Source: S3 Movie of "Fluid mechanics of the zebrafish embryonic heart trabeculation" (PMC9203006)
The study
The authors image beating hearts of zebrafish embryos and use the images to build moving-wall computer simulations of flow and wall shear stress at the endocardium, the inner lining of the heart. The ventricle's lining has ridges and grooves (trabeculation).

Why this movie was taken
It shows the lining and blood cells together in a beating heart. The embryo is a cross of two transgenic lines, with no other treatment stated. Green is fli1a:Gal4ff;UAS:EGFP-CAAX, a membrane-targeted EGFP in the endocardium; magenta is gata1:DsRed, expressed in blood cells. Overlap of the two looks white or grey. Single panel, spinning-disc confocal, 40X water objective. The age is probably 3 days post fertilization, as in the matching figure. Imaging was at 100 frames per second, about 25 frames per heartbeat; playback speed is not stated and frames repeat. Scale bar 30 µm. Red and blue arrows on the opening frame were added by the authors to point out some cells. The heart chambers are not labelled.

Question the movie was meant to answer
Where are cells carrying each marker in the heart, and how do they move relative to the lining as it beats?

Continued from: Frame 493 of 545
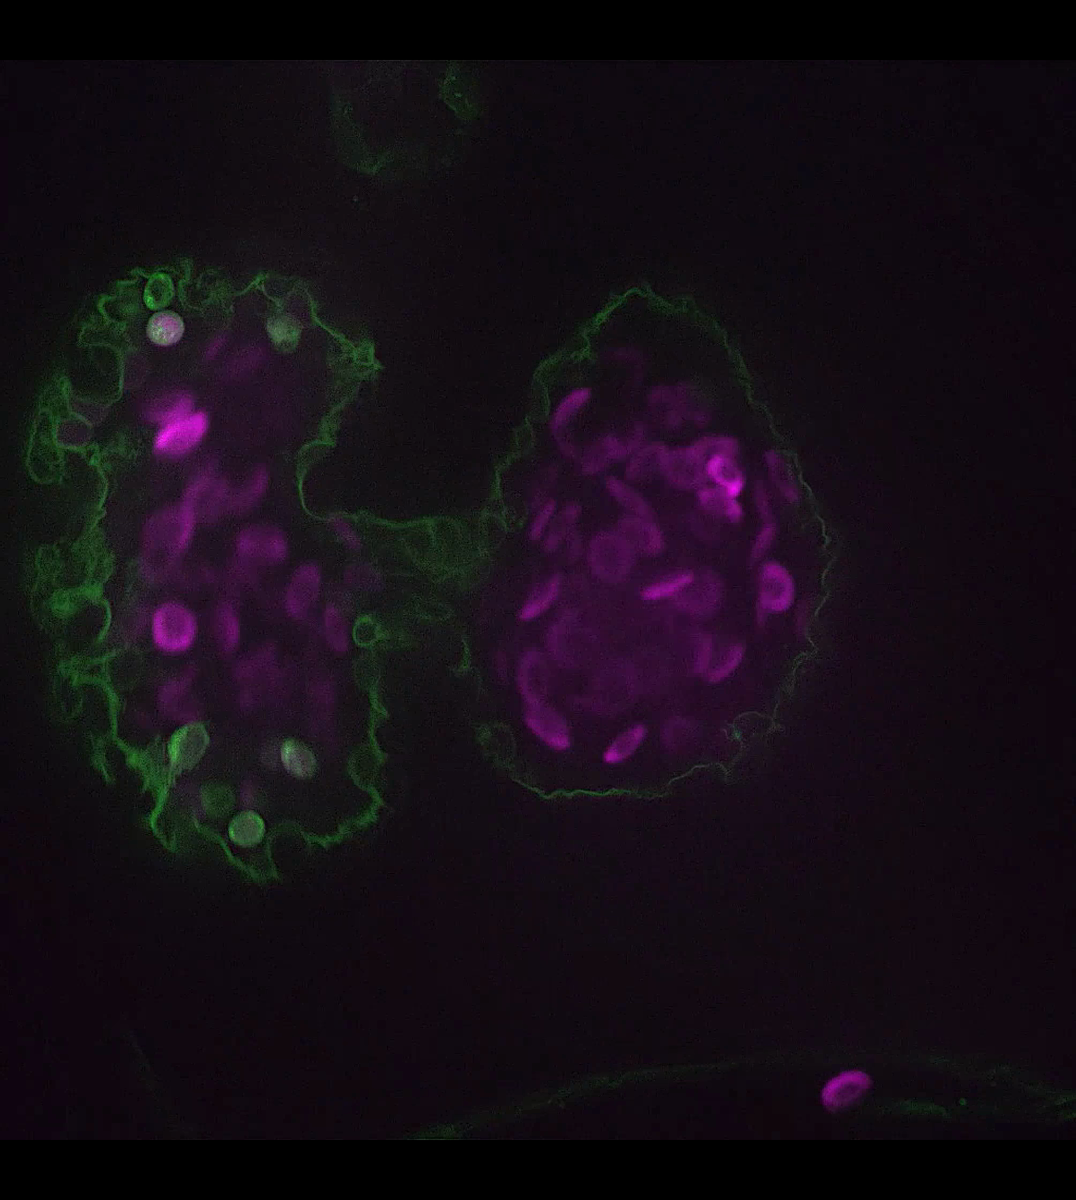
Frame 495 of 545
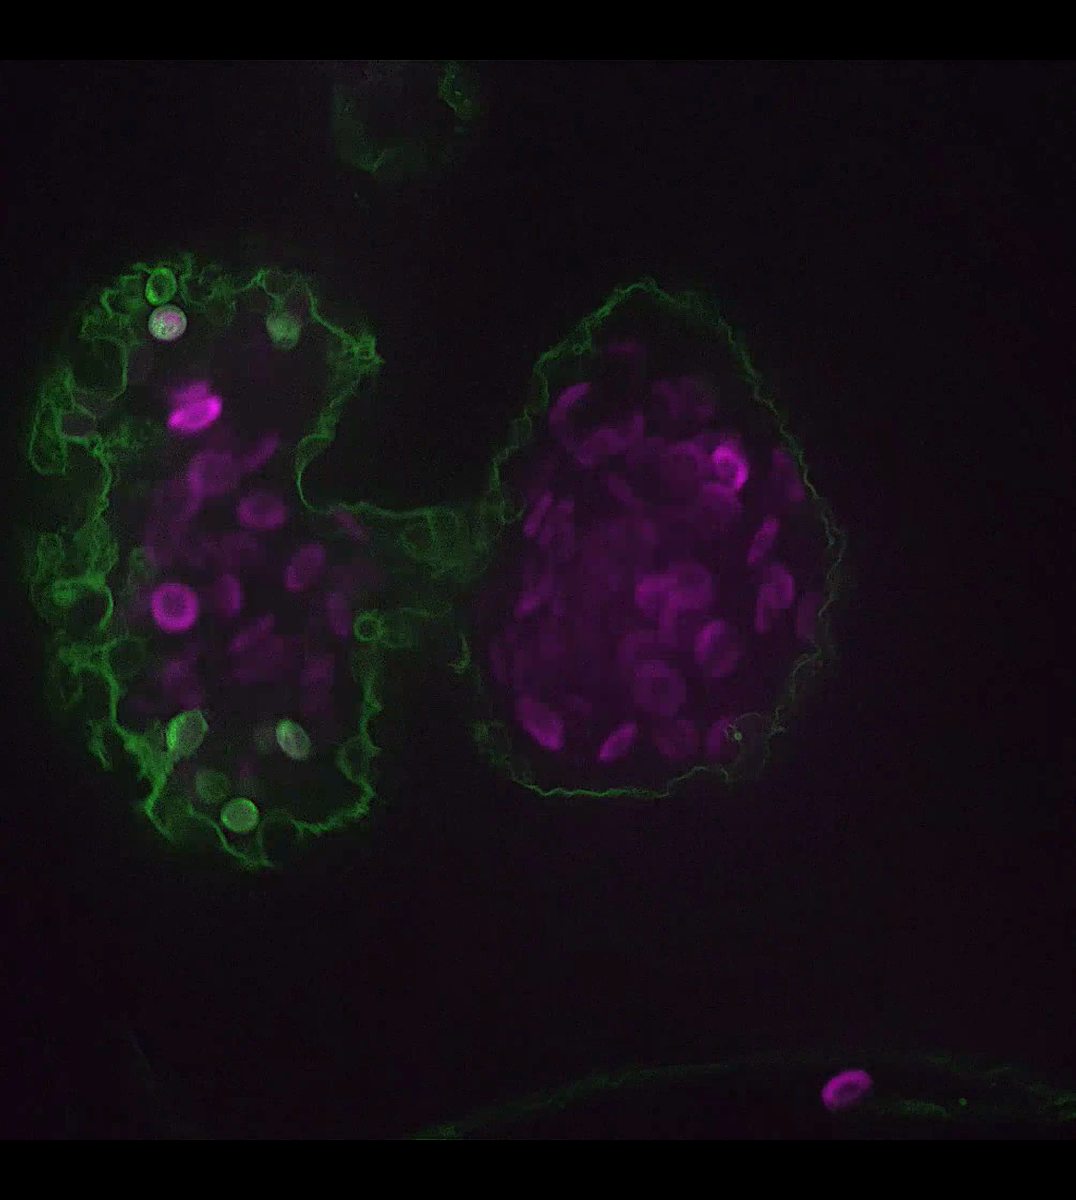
The ventricle is still ejecting, and this image update, about 10 ms, again shows blood moving faster with distance from the lining. The lower end wall rises by about 2.5 µm, the ring-shaped erythrocyte beside the trabeculated wall about 4 µm, and many central erythrocytes 5–7 µm. The bright pair ahead of them also veers away from the ridges, and dim cells beyond it fade, consistent with blood converging on an outflow outside this plane.

The tapered and round lower cells rise with the wall, as tethered cells would. The double-labelled cell farther in rises about 3.5 µm, more than the wall but less than the central stream. With its return to the same place after a full beat, that fits a slack tether in slow blood. The upper three barely move, keeping the case for retention.

The atrium widens slightly and several of its erythrocytes are replaced by others, which supports the inflow-stirring idea, although encoding blurs the rest. None enters the canal. The weak DsRed in the trabecular recess persists at about the same strength, so it does not leave with the blood seen moving past, but whether it is a cell remains unproven.

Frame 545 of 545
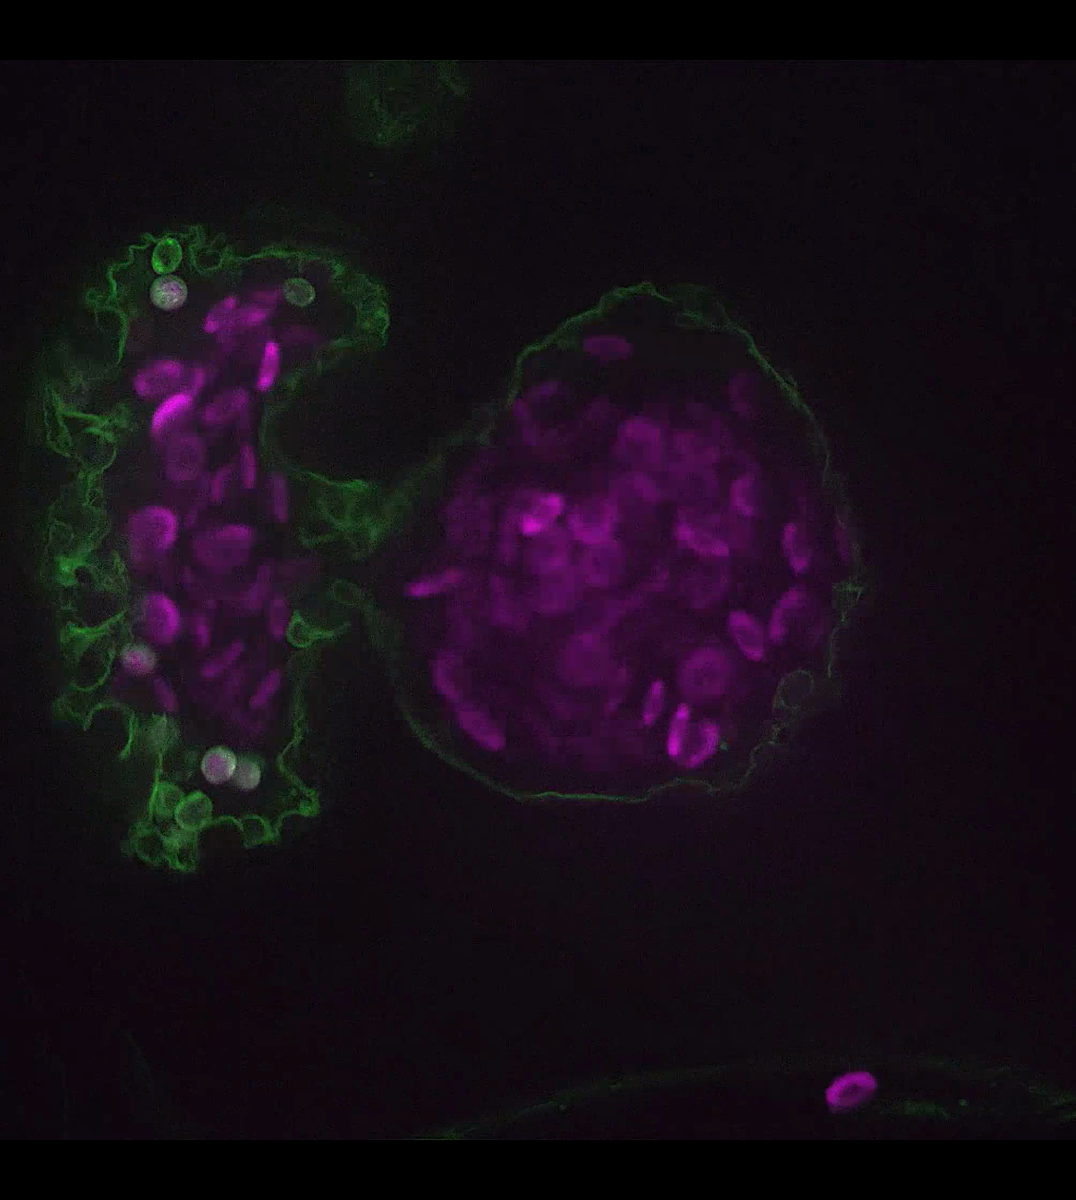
The ventricle continues to contract, but its action changes from lifting blood to squeezing the lumen sideways. The rise of the lower end wall stops, the upper end lifts, and the smooth inner wall closes on the trabeculated wall, most sharply at the end. As in the previous beat, the canal is drawn toward the ventricle and the atrium widens, its wrinkled lining pulling smooth. No erythrocyte refluxes; one now points into the canal mouth from the atrium, so filling is probably near. Erythrocytes crowd the ventricle again, so the apparent emptying noted at frame 477 was partly cells leaving this plane.

The upper labelled cells rise about 5 µm with their lining while the bright erythrocyte pair below stays nearly level, strong evidence for retention. The lower cells shift with their walls, including a touching double-labelled pair, and another double-labelled cell reappears and persists beside the trabeculated wall while erythrocytes rearrange. The upper trio and the lower pair again lie within 1–2 µm of their places at this phase of the previous beat. Most ventricular labelled cells therefore stay with the lining rather than the stream, probably through attachment or trapping; the movie cannot settle which, nor their origin. The atrial EGFP cell has left focus, so its holding rests on its earlier return to the same place.

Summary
The zebrafish embryonic heart pumps by alternating atrial and ventricular contraction, with a valve in the canal between them. The opening image is held until frame 280. Each later image lasts about eight or nine movie frames (10 ms), and the heart regains its shape after 24 images, so the rest spans about 1.3 beats of roughly 0.24 s.

- Frames 319–373: the ventricle's smooth inner wall closes on its trabeculated wall, the canal is drawn toward the ventricle and the atrium widens. Ventricular area in this plane is smallest near 356, then starts to rise.
- Frames 375–401: the valve opens and blood streams through. Ventricular relaxation probably starts the flow, then atrial contraction clearly drives it (from 383). By 401 the atrium holds few erythrocytes and the ventricle is nearly full. The atrium is smallest near 416–426, about a third of its largest area.
- By 445: the canal has cleared of blood, the ventricle begins contracting and the atrium refills.
- Frames 467–495: central erythrocytes move toward the upper ventricle faster than those beside the wall, and none is seen refluxing. The outflow itself is out of plane.
- Frame 545: the heart returns to its shape at frame 347, just before filling.

Throughout, most EGFP-positive ventricular cells stay near the endocardium.

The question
The movie answers this partly: location and motion are clear, but the means of holding and the cells' origin are not. EGFP outlines the endocardium, and DsRed marks erythrocytes flowing through both chambers. Rounder cells with both markers, or EGFP alone, lie mainly at the two ends of the ventricle.

The best evidence compares matching phases one beat apart. Between frames 1 and 487, three upper and four lower labelled cells return to within about 0.5–1.5 µm of their places, while erythrocytes are reshuffled. Frames 347 and 545 show the upper trio and a lower pair similarly. These cells therefore stay with their local wall. One lower double-labelled cell moved more like nearby blood during ejection (477–495), yet also returned, so it is probably on a slack tether. One plane and roughly one beat cannot separate adhesion from trapping. In other zebrafish hearts at about this age, rounded haematopoietic cells, many with gata1:DsRed, are stably attached, mostly on the ventricle's outer curvature (PMC11366026).

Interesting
1. Retained cells carry the two markers in different proportions, and one EGFP-rich cell tapers toward the lining (477). They could be endocardium-derived cells becoming blood or progenitors that lodged there; photoconversion in other embryos supports both sources, endocardium and dorsal aorta (PMC11366026). Persistent EGFP would look similar. In that work attachment needed Integrin α4 and Vcam1 and survived loss of trabeculae, which favours adhesion over trapping. Retention is fairly certain; origin and adhesion here are inferences. Imaging this cross at the same speed in *itga4* or *vcam1b* mutants and in hearts without trabeculae, with a runx1 reporter, would test them.

2. The atrium widens as the contracting ventricle draws in the canal (319–373, 495–545). Ventricular shortening may help pull venous blood in. The coupling in time is clear, its cause uncertain. Venous flow measurements while ventricular contraction is selectively blocked would test it.

3. An EGFP-positive cell without obvious DsRed lies in the atrium (in focus from 383). It remains by the wall after most erythrocytes have left, and a faint blur sits at the same place at matching phases a beat apart (1 and 487), so it is probably held rather than circulating. Confidence is moderate, because it goes out of focus and cannot be followed with certainty through atrial emptying (401–426). Volumetric imaging over several beats would test this.

